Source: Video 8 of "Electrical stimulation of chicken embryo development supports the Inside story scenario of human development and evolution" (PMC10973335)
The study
The author gives brief electric pulses to the heads of live chicken embryos at about day 3 of incubation (stages HH18-20), films the tissue movements that follow, and relates them to tissue texture, blood vessels and a mechanical model.

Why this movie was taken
It is one of the examples at the stronger end of the stimulation range (apparently 0.2 V; pulses generally 1 s, paired electrodes 500 µm apart placed near the midbrain along the median axis). The embryo is the ISABROWN strain, unstained, freed of its amniotic sac and kept warm in PBS. Single grey-scale light-microscope view of the head from the side, 4X objective; no fluorescent marker. Labels seen in the first frame: hb hindbrain, bv brain vesicle, cv cardinal vein (arrow), e eye, nv nasal vesicle, map mandibular primordium, H heart. Total time given as 53 min (about 55 min in the main text); no printed clock or scale bar. When the pulse falls relative to the first frame is not stated.

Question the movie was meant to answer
After the stimulation, do the size of the brain vesicles, the position of the head and the blood vessels change, and if so how and when?

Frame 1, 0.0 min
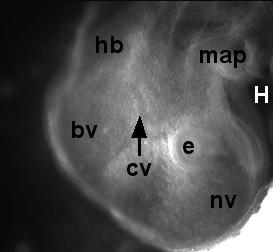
The head of a day-3 chick embryo is a set of fluid-filled brain vesicles enclosed by a thin neuroepithelium, with loose mesenchyme, blood vessels and surface ectoderm around them. In chick embryos generally, fluid secreted into the closed neural tube keeps the vesicles under slight pressure, and the wall resists through cell adhesion, extracellular matrix and actomyosin tension. Vesicle size therefore depends on the balance between fluid pressure and wall tension, while the heart separately fills the vessels. A brief pulse near the midbrain could upset this balance, probably by depolarising cells, raising calcium and triggering contraction, though direct electrical injury or fluid leakage could also change vesicle size. The experiment asks whether the vesicles, head posture and vessels respond, and how fast.

At this point the vesicles look inflated: the brain vesicle bulges outward in a smooth, taut curve, and only a shallow constriction separates it from the hindbrain, with its straighter, thin roof. The head is strongly flexed, bringing the face toward the heart, with the mandibular primordium beside it. The eye cup is rounded and intact. The cardinal vein lies in hazy tissue without a sharp outline, so its filling cannot be judged. Whether the pulse has already been given is unknown, so this is a reference state, not necessarily an unstimulated one.

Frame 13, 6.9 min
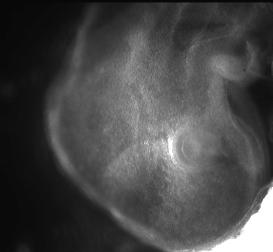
The head's behaviour in these first minutes is mostly not recorded: one image is held for almost the whole interval, so the stillness says nothing about whether the brain vesicles were keeping their volume. Only the final, label-free image is new, and it differs from the first by no more than one ordinary time step. In that step the midbrain wall keeps its taut outward curve, the constriction next to the hindbrain is no deeper, and the eye, nasal region and mandibular primordium keep their spacing. Collapse from leakage or strong contraction is therefore not seen, but a balance between fluid pressure and wall tension has not been tested over time.

With the labels gone, the lens shows as a curved edge inside the optic cup, and two faint streaks flank a narrow darker gap where the arrow marked the cardinal vein. They are probably the vein's margins. The arrow and label hid part of this area before, so they are not evidence of filling or dilation.

The image at 6.9 min is thus the practical starting point. The pulse could have been given before it or could still be to come, and the elapsed time up to here may be overstated.

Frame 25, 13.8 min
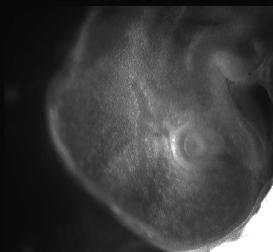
The labelled vein is opening while the brain vesicles still keep their size. Beside the eye, the two streaks sharpen into margins on either side of a darker channel, which widens by roughly 12–25% between 6.9 and 13.8 min. Blood filling and dilation of the cardinal vein would explain a channel that gets both wider and darker. Better focus on the superficial side of the head contributes, since the lens also resolves into a complete ring and the flank texture sharpens, but focus alone should not push the margins apart. Dilation is therefore probable rather than proven.

The head as a whole shifts slightly toward its neck and dorsal side relative to the background, by about 4–6% of the midbrain-to-eye distance. Midbrain wall, eye, hindbrain roof and mandible move together, and the projected head size is unchanged to within about 1%. A small settling or backward tilt of the whole head fits this better than contraction, because a contracting vesicle would draw its wall toward the eye.

The ventral face begins to bulge into the dark space in front of the heart, flattening the waist below the mandibular primordium, and the edge of a membrane near the heart comes into view there. The space is not opening. These changes take minutes, not seconds, and cannot be tied to the pulse.

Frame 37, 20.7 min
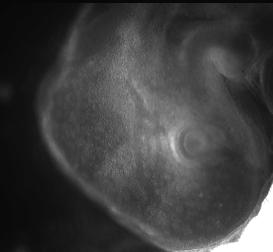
The head now begins to enlarge and to flex forward. Between 13.8 and 20.7 min the distance from midbrain wall to eye grows by about 5% and from midbrain wall to mandible by about 2–3%, and the outline traced by eye, face, midbrain, hindbrain and forebrain gains roughly 6% in area. Relative to the background the dorsal midbrain wall and hindbrain roof hardly move, while the eye and forebrain swing toward the heart by about 5% of the midbrain-to-eye distance, so the face pushes into the space beside the mandible. Brain vesicles inflating under raised fluid or vascular pressure could drive both changes, because expanding linked vesicles tend to bend forward. Roll of the head could contribute to this first step, since the growth is mostly along one axis. The smooth course over minutes suggests fluid redistribution or viscous yielding rather than a twitch.

The cardinal vein's channel is widest near 17 min, about 20–35% wider than at 6.9 min, and then begins to narrow. The channel is also close to its darkest when widest, so blur does not explain the widening. Vein filling before and during the start of head enlargement would fit a surge in blood flow from the heart, though heart rate is not reported here.

The midbrain wall next to the hindbrain shows a fainter outer layer over a brighter inner one, possibly surface ectoderm and mesenchyme over neuroepithelium.

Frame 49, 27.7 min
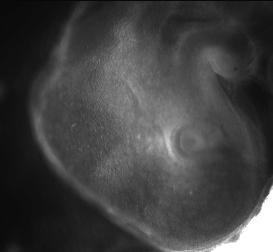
The head continues to enlarge and flex forward, more slowly. Midbrain-to-eye and midbrain-to-mandible spacing each gain about 2%, and the head outline gains about 2% in area, less than half of the previous interval's increase. The dorsal midbrain wall and hindbrain roof stay almost fixed against the background, while the eye, mandible and lower forebrain move toward the heart side by about 2–3% of the midbrain-to-eye distance. The whole picture drifts in the opposite direction, which makes the head seem to retreat from the heart, but the background drifts with it. Slow inflation of the vesicles, with the face pushed ventrally, fits this better than lifting of the head. The steady pace suggests a pressure rise resisted by viscous tissue; some out-of-plane roll remains possible.

The cardinal vein has narrowed to a streak: its channel is now no wider than at 6.9 min and clearly narrower than near 17 min. The dilation was therefore transient, or the wider part of the vessel has moved out of focus as the head turned.

Fine surface texture and a small bright fleck stand out over the midbrain flank from about 24 min, while specks in front of the eye fade, as expected if the flank bulges or tilts toward the focal plane. The midbrain–hindbrain constriction stays shallow, with no sign of a strong contraction.

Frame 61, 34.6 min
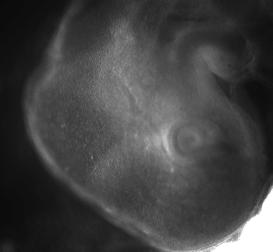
The face is still being carried forward, toward the heart, as the head enlarges. Midbrain-to-eye spacing grows by about 2% and midbrain-to-mandible by about 1%, and the head outline gains about 3% in area. Against the background the dorsal midbrain wall is nearly stationary, while the eye, forebrain wall and ventral face advance by about 3–4% of the midbrain-to-eye distance and the mandible by half as much. The dorsal brain therefore does not lead the movement; it acts as the fixed side from which the face is pushed. Expansion of the vesicles with slow forward flexion explains this, and deflation or strong contraction does not. The gradual pace is probably set by viscous yielding of the wall and surrounding mesenchyme.

The cardinal vein remains a narrow, sinuous dark channel between brighter margins, with no renewed widening. The brain therefore goes on enlarging although the visible vein has narrowed, so either pressure is no longer reflected in this vessel, or its broad part lies out of focus.

The flank fleck travels farther than the wall, and a speck near the forebrain shifts in steps toward the eye. Both are probably loose on the surface, so they are weak evidence for movement of the tissue beneath.

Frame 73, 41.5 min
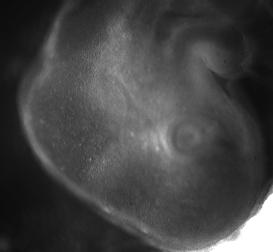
The head goes on swelling and flexing forward, and the enlargement is no longer along one axis only. Midbrain-to-eye spacing grows by about 2% and midbrain-to-mandible by about 1%, while the midbrain wall also draws away from the lower forebrain wall by nearly 4%. The outline gains almost 4% in area. Rotation in the plane would keep these distances constant, and a simple roll would stretch one direction only, so expansion of the vesicles is now the likelier reading. Against the background the dorsal midbrain wall and mandible barely move, and the eye and forebrain continue ventrally by about 2% of the midbrain-to-eye distance. The movement still builds gradually, as expected of viscous tissue yielding to pressure.

The bright crescent along the optic cup has dimmed and now looks divided into two or three lines, beside parallel bands that were already present between eye and midbrain from early in the recording. With the crescent fainter, bands of similar spacing stand out more evenly. They may be a fixed ring-like texture of the surface tissue around the eye; nothing here shows new folds forming.

The cardinal vein's dark channel loses some contrast but keeps its narrow width, so there is no evidence of dilation in this interval.

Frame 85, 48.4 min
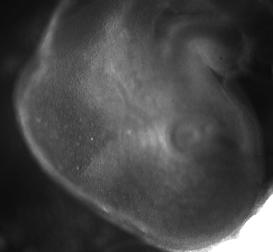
The head is still expanding and flexing forward, at a slightly lower rate. Midbrain-to-eye spacing gains under 2%, midbrain-to-mandible about 1%, and the outline about 3% in area. The mandible-to-eye distance now grows too, by nearly 3%, so the enlargement reaches the face as well as the dorsal brain. Against the background the midbrain wall and hindbrain roof move dorsally by less than 1%, while the eye and forebrain move ventrally by about 1–2%. The vesicles therefore push slightly outward on both sides, as an inflating chamber would, with only about half a degree of forward rotation. Slow yielding to internal pressure still fits better than a twitch.

The midbrain–hindbrain junction has become more angular. An expanding midbrain bulging beside a stiffer boundary would deepen the groove without any active contraction there, although contraction of the boundary, or tilt sharpening its profile, could look similar.

The upper part of the cardinal vein's channel shows slightly more contrast from about 44–46 min, but its width does not increase in a lasting way. Dilation is not supported at this stage.

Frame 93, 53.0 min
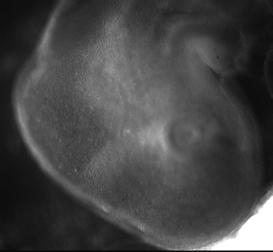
The enlargement and forward flexion of the head have nearly stalled. Midbrain-to-eye spacing gains only about 0.4%, the outline about 0.5% in area, and rotation about a tenth of a degree; the small remaining dorsal shift is shared by the background and is not movement of the head. Per minute, the spacing grows about a third as fast as in the previous interval. Pressure in the vesicles and resistance of the wall, mesenchyme and neck may be approaching balance, although less than five minutes is too short to show a true plateau. The vesicles stay inflated, and the angular midbrain–hindbrain junction does not progress to a contraction.

The cardinal vein's channel is a thin, faint line, no wider than before. The parallel bands beside the eye look smoother but can still be made out.

Across the movie, the head enlarges and its face is carried toward the heart. Midbrain-to-eye distance has risen by about 16% and midbrain-to-mandible by about 8%, and both dimensions of the outline have lengthened, so vesicle dilation is likely even though depth was not imaged. The vein widened early and then narrowed. Without a known pulse time or a record of heart rate, stimulation and a stronger heartbeat remain possible causes that this movie cannot separate from spontaneous change.

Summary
The chick head behaves as an inflatable, soft composite: in other chick work, fluid secreted into the closed neural tube keeps the lumen under pressure that expands the brain (PMC7618324), while mesenchyme, ectoderm and neck tissue resist. For about the first 6 min a single image is held, so the movement record starts near 7 min. From 7 to 14 min the head kept its size and shifted slightly toward the neck, while the channel of the labelled cardinal vein widened and darkened. From about 14 min the head enlarged and flexed forward, fastest until 21 min, then steadily until about 48 min, and nearly stopped by 53 min. The vein was widest near 17 min and had narrowed by 28 min.

The full sequence gives a consistent direction. Midbrain-to-eye distance rises by about 16%, midbrain-to-mandible by about 8%, and the head outline by nearly 20% in area. The picture drifts dorsally, but so does its background; relative to that background the dorsal midbrain wall hardly moves after 14 min, and the eye advances toward the heart by about 13% of the midbrain-to-eye distance. The line from mandible to eye turns by about 7°, which shows the face swinging forward. The slow course suggests viscous yielding to pressure, not a muscle-like twitch.

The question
Largely answered for what changes, not for why. The brain region enlarges: between 13.8 and 53.0 min both main dimensions of the outline lengthen, by roughly 13% and 6%. In-plane rotation cannot do this and a simple roll would lengthen only one, so vesicle dilation is the best reading, though volume is not measured. The head changes position by flexing forward, clearest when 13.8, 34.6 and 53.0 min are compared. The vein channel widens by about 20–35% between 6.9 and about 17 min, then narrows below its starting width; this is probably transient dilation, although focus affects its visibility. The author links such dilation and forward flexion to a stronger heartbeat. This movie does not report heart rate, the pulse time or an unstimulated control, so that cause is neither shown nor excluded.

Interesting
First, vein widening begins before the head enlarges and reverses while enlargement continues. A surge of blood may start the inflation, with fluid pressure or tissue creep sustaining it; or the vein simply leaves focus as the head turns. Confidence is moderate in the order, low in the cause. Filming heart rate, labelled blood and vesicle pressure together, in pulsed and sham embryos, would test this.

Second, the enlargement is uneven: the midbrain wall stays in place while the eye and forebrain are carried ventrally, and the midbrain–hindbrain junction becomes more angular. Linked vesicles swelling between stiffer boundaries would bend forward in this way, but roll could exaggerate it. Confidence is high in the displacement, moderate in dilation. Three-dimensional imaging with surface beads would separate strain from roll, and venting the lumen would test pressure.

Third, a faint outer layer stands off a brighter inner one on the midbrain wall near the hindbrain junction, clearly by about 21 min and to the end. Ectoderm and mesenchyme may be separating from neuroepithelium, perhaps through swelling in PBS, or tilt may expose two contours. Confidence is low. Optical coherence tomography and changed bath osmolarity would test this.

